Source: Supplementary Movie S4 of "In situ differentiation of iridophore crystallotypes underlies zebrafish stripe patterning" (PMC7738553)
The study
Adult zebrafish have dark stripes and light interstripes, both containing reflective cells called iridophores. These are densely packed in interstripes and loosely arranged, star-shaped, in stripes. The authors use time-lapse imaging, fate mapping and other methods to test competing ideas of how iridophores come to occupy each region.

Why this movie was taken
It is one of several close-ups, cropped from larger fields, following individual cells in the prospective stripe. Trunk tissue from a transgenic fish was imaged ex vivo on a spinning-disk microscope. Membrane-targeted mCherry is driven by pnp4a regulatory elements, which are active as iridophores begin to differentiate. Single panel, greyscale; labelled cells appear dark on a pale background, so the display seems inverted. Ventral appears to be down. Coloured arrowheads were added by the authors to point out individual cells. The methods give one image every 5 min for 15 h unless noted, which fits the 181 frames. Exact stage and scale are not given for this clip.

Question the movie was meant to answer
What do pnp4a-labelled cells in the prospective stripe do over time, and how does the labelled population there change?

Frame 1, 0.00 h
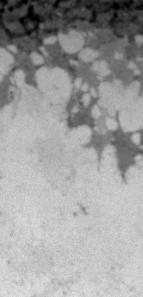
This is the skin pigment layer of a zebrafish building its adult pattern, in which iridophores reflect light from stacked guanine crystals. pnp4a encodes a purine-metabolism enzyme that helps supply that guanine, so its regulatory elements switch on as a cell commits to this fate, and membrane mCherry then outlines the cell. Iridophores come from neural crest-derived progenitors. The open question is how the loose ones reach the stripe: interstripe cells could loosen and migrate in, or progenitors already there could differentiate in place. Only following individual cells can separate these, by showing whether new labelled cells arrive by movement, division or local onset of the reporter.

At the start, iridophores at the dorsal edge form a packed, strongly labelled sheet, presumably the interstripe margin. Just ventral to it, star-shaped labelled cells touch through short arms, leaving rounded gaps that unlabelled cells, perhaps melanophores, may fill. The most ventral of these cells extend tapered processes into the prospective stripe, which is otherwise almost free of label apart from a few small specks that could be debris or a faint cell. Signal varies between the star-shaped cells, perhaps reflecting different stages of differentiation or differences in depth. A single frame cannot reveal where they came from.

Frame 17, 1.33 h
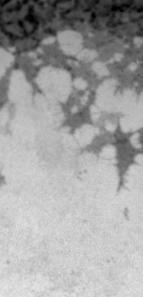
The star-shaped iridophores are remodelling their edges while their bodies largely hold position, so the labelled front has barely advanced into the prospective stripe. The most ventral cell pushes its tapered tip slightly farther ventrally and sprouts fine side spikes, while its dorsal arm shortens and then partly re-extends. Its neighbour withdraws a ventral process within about 15 minutes and later reaches sideways with thin protrusions. This is probably actin-driven probing of neighbours and substrate, without net migration so far. A weakly labelled cell between them spreads along the edge of a gap, so faint signal there marks a real cell, either dim or lying at another depth.

I see no division and no clear local onset of the reporter. A labelled process pokes in from the anterior or posterior edge of the view, from a cell whose origin is hidden. The ventral specks change position between frames, arguing against a stationary differentiating cell; they may be labelled debris, possibly carried by unlabelled phagocytes.

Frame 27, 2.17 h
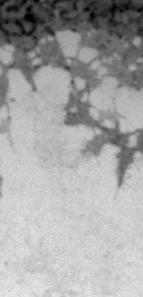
The most ventral iridophore-lineage cell now apparently divides at the very edge of the prospective stripe. From about 1.5 h it narrows and its label deepens, most strongly along its margins. Its area falls by about a third while its total label does not rise, so existing membrane is gathering into a smaller outline rather than pnp4a-reporter expression climbing. At 1.83 h the compact body pinches into a dorsal and a ventral lobe with a sharp, strongly labelled line between them. By 2.17 h both lobes have paled and spread: the dorsal one flattens among its neighbours, and the ventral one keeps the tapered process. This fits cleavage better than a passing contraction, although the cell never became a clean sphere and nothing here marks its DNA. The process stays out throughout, and its tip gains almost no ground.

The cell dorsal to this group meanwhile grows an arm from its ventral side, which by 2.0 to 2.17 h appears to meet or overlap the dorsal daughter, though a projected view cannot prove contact. The weakly labelled neighbour swings its ventral lobe and ends with a ragged, spiky edge.

I see no local reporter onset. Most ventral specks relocate or vanish within minutes, favouring mobile debris, and the prospective stripe beyond the front stays essentially free of labelled cells.

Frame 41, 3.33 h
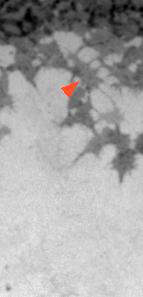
The two presumed daughters settle side by side at the stripe edge, and the contacts formed there prove temporary. A sharp line still separates the daughters at 3.33 h, which supports a completed division. The ventral daughter broadens into a spiky body and pulls its tip back, while the dorsal one spreads short spikes among its neighbours.

The iridophore that had reached toward this group now withdraws: its arm thins by about 2.6 h, is largely gone by 2.75 h, and the cell gathers into a denser, upright body before spreading slightly again. The weakly labelled neighbour does the reverse, drawing its ragged lobe into a long, tapered process that points obliquely into the prospective stripe. Such alternating extension and retraction probably reflects local actin remodelling and changing adhesion; the front as a whole does not advance.

The authors' arrowhead, present by 3.17 h, points to the labelled cell just dorsal to the one that retracted its arm. That cell still has its arms spread and shows no sign of division.

One faint ventral speck stays nearly in place, unlike the others. A darker speck appears near it at 3.33 h; one frame cannot distinguish debris from an emerging cell.

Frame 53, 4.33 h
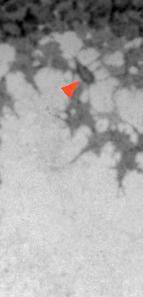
A second labelled cell at the stripe edge divides, this time with its cleavage visible. An iridophore-lineage cell dorsal to the leading group draws in its arms by 3.67 h and becomes a dense, rounded body with a strong membrane rim and one trailing process by 3.83 to 3.92 h. At 4.00 h the body constricts into two unequal lobes, by 4.08 h these are two paler, adjoining patches, and by 4.17 h they have spread. Rounding, splitting and respreading within about half an hour fits mitosis rather than death, which should leave fragments. The stronger signal is probably membrane gathered into a smaller outline, not a burst of reporter expression.

The arrowhead's cell starts the same sequence, condensing from 4.17 h into a dense spindle with a dark rim by 4.33 h.

The most ventral iridophore narrows and sends a thin, forked tip farther ventrally, only regaining ground lost earlier, without clear body migration. The dark ventral speck vanishes, returns and vanishes again, favouring debris over an emerging cell.

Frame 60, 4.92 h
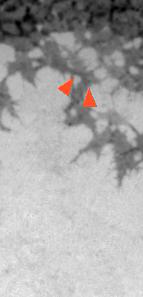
The arrowhead's iridophore-lineage cell completes its rounding and divides, adding a labelled cell by local proliferation rather than arrival. It is an oval at 4.50 h with a strong rim and paler interior, as expected for membrane mCherry around a rounded mitotic cell. At 4.58 h it is two adjoining round lobes, and by 4.67 h paler label is spread along the arms of the network, where the authors now mark two cells. The daughters have evidently flattened and reattached within about ten minutes, and afterwards change little, though their shared boundary is hard to follow once they spread. The sequence repeats the rounding and splitting seen half an hour earlier in a nearby cell.

Both daughters remain at the stripe edge. The oblique process thickens while its fine tip shortens, and the most ventral iridophore grows side spikes but loses a little ground at its tip. The very faint cell at the edge of the gap, labelled since the start, spreads wider from about 4.6 h and grows spiky arms between the daughters and the leading group; its reporter was already on, so this is a change of shape. A spiky labelled cell also reaches in from the lateral edge of the view.

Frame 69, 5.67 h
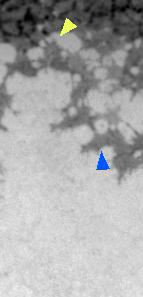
The iridophore-lineage cells at the stripe edge keep exchanging one protrusion for another, and the front still does not advance. The weakly labelled cell withdraws its oblique process steadily from about 5.0 h, leaving a blunt, spiky margin. Meanwhile the cell just dorsal, which retracted its arm earlier, sends out a spiky sideways arm between 5.0 and 5.33 h and holds it. Near the interstripe, another cell loses its pointed ventral process after 5.33 h. Such opposite behaviour in neighbours suggests local control of actin and adhesion rather than a shared directional pull.

The presumed daughters stay in place, so division has not yet led to visible dispersal into the stripe.

The authors now mark the cell that withdrew its oblique process and, by 5.67 h, a cell near the interstripe margin. Withdrawal or narrowing preceded each of the earlier divisions, so the first may be preparing to divide, but retraction alone is common here and neither cell has rounded. The prospective stripe farther ventrally gains no clear labelled cell.

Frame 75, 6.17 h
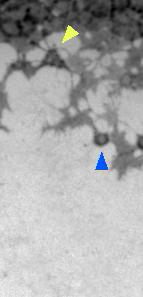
The weakly labelled iridophore-lineage cell that withdrew its oblique process now rounds up, strengthening the suspicion that it is preparing to divide. It gathers its remaining spread margin from about 5.83 h, is compact by 6.00 h, and by 6.17 h forms a small sphere with a strong membrane rim and paler interior. This resembles the earlier mitoses, but cleavage is not yet visible; death remains possible, though there is no clear fragmentation. Its label strengthens as it shrinks, so its earlier faintness probably owed something to thin spreading.

The marked cell near the interstripe also condenses, from a broad patch at 5.75 h to a dense triangle by 6.08 h, still tethered by fine arms. An unmarked neighbour darkens slightly sooner, breaks up into two or three dense lumps at 6.08 h and is respreading by 6.17 h. That timing would suit a division too, but no membrane line between daughters can be followed, so contraction alone remains possible.

At the lateral edge, an arm already labelled at 5.83 h condenses into a dense body by 6.00 h, apparently another cell drawing itself in. The most ventral cell gains no ground, and the territory beyond it stays without clear labelled cells.

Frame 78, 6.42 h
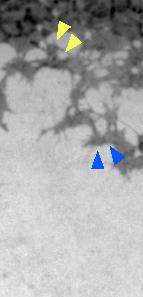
Two labelled iridophore-lineage cells now apparently divide almost together, one at the ventral front and one near the interstripe. The weakly labelled cell, a single sphere at 6.17 h, becomes two adjoining dense bodies by 6.25 h, which makes death unlikely. By 6.42 h both daughters have flattened and regrown spiky arms that rejoin the network, and their label pales again as the membrane spreads.

The cell near the interstripe stays a tethered triangle until 6.25 h, then resolves by 6.33 h into a dorsal lump and a ventral bar that begin to spread. The authors mark two cells there by 6.42 h, supporting division, although this cell never formed a clean sphere and the boundary is less certain.

The first pair separates along the front and the second roughly dorsoventrally, so these two events show no shared orientation. The dense body at the lateral edge lengthens and at 6.33 h shows two stacked lobes, so it is probably dividing too, although most of it lies outside the view. The labelled population thus grows locally, without entry into the territory beyond.

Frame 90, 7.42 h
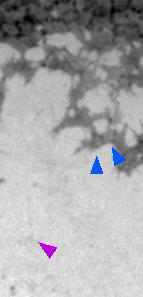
The very faint star-shaped cell just dorsal to the two front daughters now divides, continuing local growth at the stripe edge. It draws in its arms at 6.50 h, is a round body with a membrane rim by 6.58 to 6.67 h, splits into two lobes at 6.75 h, and by 6.83 to 6.92 h these flatten to either side as pale sheets. A whole labelled cell can be followed into this body, so it is not a fragment. Its signal strengthens as it rounds and fades as it spreads, so much of its faintness comes from being thin. The dense body at the lateral edge has also respread by 6.58 h.

The long sideways arm of the neighbouring iridophore-lineage cell holds until about 6.9 h, then shortens to a blunt edge by 7.25 h. One front daughter reaches obliquely outward, yet both remain attached to the network.

From 7.08 h the authors mark a spot deep in the prospective stripe, far from this front. At most a faint smudge is visible there, barely above background, perhaps the first trace of a cell switching on the pnp4a reporter in place. A nearby speck wanders past and away while the arrowhead stays put, so it is probably not the marked object, and probably debris or a small mobile cell.

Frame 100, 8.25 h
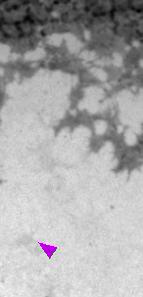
The prospective stripe now offers its first reasonable sign of a labelled cell arising in place. At the authors' mark, the smudge I could barely see at 7.4 h persists and is a little clearer by 8.0 to 8.25 h, with no labelled process linking it to the distant front. A progenitor already there and slowly building up pnp4a-driven membrane mCherry would look like this. It is still barely above background, so a cell rising into focus or spreading into view remains possible. A cluster of specks instead drifts along the ventral edge and largely leaves view within an hour, behaving like mobile debris or a small motile cell.

At the front, one recent daughter draws its oblique tip into a blunt lobe, its margin turning ragged again at 8.08 h. The most ventral cell adds only a fine spike, so the front holds. Nearer the interstripe, labelled cells spread thin sheets and arms across gaps, partly filling them, with no clear division.

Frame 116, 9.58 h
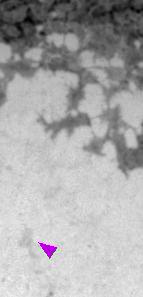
The marked patch deep in the prospective stripe now behaves like a living cell that is building up label where it lies. It puts out a ventral process between about 8.6 and 9.25 h and is dorsoventrally elongated by 9.58 h, staying near the same place. Its pnp4a-reporter signal rises steadily as it does so: both its detectable area and its total label above background grow, the latter by about half. Compaction of a thin cell would shrink the area, so reporter accumulation fits better, although rising into focus is not excluded. I see no labelled cell travelling to it from the front, which favours local differentiation, though arrival while unlabelled remains possible. The darker specks ventral to it keep shifting and look separate.

At the front, the sideways arm extends again and frays into branches. The adjacent daughter pushes an oblique process ventrally until about 9.17 h, then withdraws it and spreads sideways. By 9.58 h the broad bridge beside the arm's cell has thinned to threads, suggesting loosening contact. The most ventral cell's tip advances until about 9.1 h and then pulls back. No division is clear.

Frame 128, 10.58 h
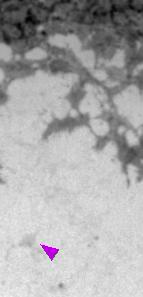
The faint cell deep in the prospective stripe keeps strengthening the case for local differentiation. It stays near its original place and reshapes from a dorsoventral streak into a broader, angular patch with a sideways process by about 9.9 h, which it keeps to 10.58 h. Its label deepens while its outline widens, as expected if pnp4a-driven membrane mCherry is accumulating rather than being gathered into a smaller area. Label nearer the interstripe is fading slightly over the same hours, so a general brightening of the view does not explain it. No labelled cell reaches it from the front.

The most ventral front cell lengthens its tip into a thin process, fastest around 9.75 to 10.1 h, and forms a second prong by 10.58 h. Its body stays behind and darkens without rounding or splitting, so this is probing rather than migration or division. Its neighbouring daughter withdraws to a blunt lobe by 10.08 h, then shortens. The sideways arm loses its frayed branches, yet its threads to that daughter persist, so contact holds. Nearer the interstripe, label draws into a long oblique strand, perhaps aligned or tensioned cells. A spiky process enters at the lateral edge by 10.58 h, its origin hidden. No division is clear.

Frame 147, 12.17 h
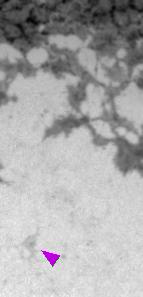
The faint cell deep in the prospective stripe is taking on a branched form, strengthening the view that a living cell is differentiating there in place. Its angular body sends a thin process dorsally, clearest from about 11.9 h, and by 12.17 h short ventral arms frame a small gap. It stays near its original position, still unconnected to the front, and its pnp4a-reporter signal barely rises, so the change is mainly in shape. A darker speck travels up beside it by 11.33 h and is gone by 11.67 h, fitting mobile debris or a small motile cell. Another faint patch persists between this cell and the front; it could be a second early cell or out-of-focus label.

The most ventral front iridophore withdraws its forked prongs between 10.83 and 11.08 h, then spreads a broad, ragged lobe ventrally. It is exchanging narrow probing for a wider leading margin, with little net advance. Above the sideways arm, a cell reconnects to it through thin threads. I see no clear division.

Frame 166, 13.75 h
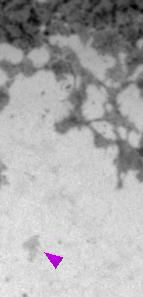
The marked cell deep in the prospective stripe now reads as a real pnp4a-expressing cell differentiating where it was first seen. It becomes star-shaped by 12.67 h, keeps a dorsal process through 13.50 h, then draws it in to form a denser patch by 13.75 h. Its outline was already clearer while the arms were out, so compaction alone does not explain the gain, and reporter build-up is likelier than before, though focus may contribute. It remains isolated, and no labelled cell has travelled to it from the front.

At the front, the cell above the sideways arm turns its threads into a broad bridge by about 12.67 h and keeps it. The arm then shortens from a tapered process to a blunt lobe, mostly after 13.25 h. The most ventral iridophore narrows its ragged lobe into a thin ventral process by 13.0 h and holds it, with no clear body migration. Nearer the interstripe, a strand between two gaps is lost by 12.42 h, merging them. I see no clear division.

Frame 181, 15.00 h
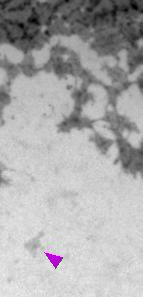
By the end, the marked cell deep in the prospective stripe is still isolated and alive. It regrows an oblique dorsal process from about 14.6 h and becomes angular again, without leaving its site. Its pnp4a-reporter signal has levelled off. Between it and the front, the second faint patch keeps a curved outline that stands out slightly more by 14.9 h, making another early or thinly spread cell more plausible, though it is still barely above background.

The most ventral front iridophore loses its long ventral process mostly between 14.3 and 14.8 h, leaving a broad, fringed margin, so that probe never became migration. The cell above the sideways arm pushes a lobe into the neighbouring gap after 14.6 h, while one front daughter turns spiky. A long, very thin labelled filament also runs into the stripe from the lateral edge at about 14.25 to 14.75 h, beside the spiky process there; its cell lies out of view. I see no division.

Over 15 h, labelled cells were added by local division at the stripe edge and probably by in-place differentiation deeper in. No labelled cell was seen migrating from the interstripe into the stripe, although this cropped view cannot exclude it elsewhere.

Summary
Iridophore-lineage cells at the stripe edge form a branched network whose arms extend, meet neighbours and retract, probably through local actin and adhesion changes. Most cell bodies stay near their sites, so 15 h of probing brings no sustained advance into the prospective stripe. The network instead adds cells by division. A cell draws in, its membrane label concentrates, it splits into two lobes, and the presumed daughters flatten and reattach within about ten minutes. This is seen in the most ventral cell at 1.83 h, in cells farther dorsally at 4.00 and 4.58 h, at the front at 6.25 h and in a very faint cell at 6.75 h. The pair near the interstripe at 6.33 h is less distinct, and two further condensing cells near 6.1 and 6.3 h may also have divided. I see no clear division afterwards.

Deeper in the prospective stripe, a patch barely above background is marked from 7.08 h. Its area and total label grow steadily to about 11 h, with a slower rise to about 13.5 h, while it elongates by 9.58 h, branches by about 12.2 h and is angular at 15.00 h. It is probably a progenitor accumulating pnp4a-driven membrane mCherry as it differentiates in place. Compaction cannot explain a larger and stronger patch, although focus may contribute.

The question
The movie answers it largely for this small area. Labelled cells at the stripe edge repeatedly remodel, and at least five appear to divide (1.83 to 6.75 h), with daughters staying local. Deeper in, one isolated cell becomes detectable without a labelled cell travelling to it (7.08 h onward; compare 9.58 and 15.00 h). The labelled population therefore grows by local proliferation and probably by in-place differentiation, rather than visible immigration from the interstripe. The faint cell's ancestry is unknown, it could have arrived unlabelled, and its final identity is not shown. A spiky labelled process at the lateral edge at 15.00 h has a hidden origin. In another clip from this study one daughter moves well ventrally after its division, so staying put is not universal, and one cropped clip cannot establish how common each route is.

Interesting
First, all the apparent divisions fall between about 1.8 and 6.8 h, most of them after 4 h, and none is clear in the last 8 h. Shared growth cues followed by their loss could cause this, as could declining culture health or chance; my confidence in the pattern is moderate, given few events. More explants and a cell-cycle reporter such as FUCCI would test it.

Second, dividing cells already express the pnp4a reporter and regain arms within minutes, so starting differentiation need not end proliferation. Confidence is fairly high where two lobes are seen, lower for the pair near the interstripe. A nuclear label would confirm mitosis, and following daughters until they form reflective crystals would reveal their fate.

Third, large unlabelled gaps within the network change outline but some persist all 15 h, even as neighbouring arms probe them. Unlabelled cells, perhaps melanophores, may occupy them and restrict iridophore spreading. The persistence is clear, but the cause is a guess. Co-imaging a melanophore marker, then ablating those cells, would show whether iridophores fill the space.

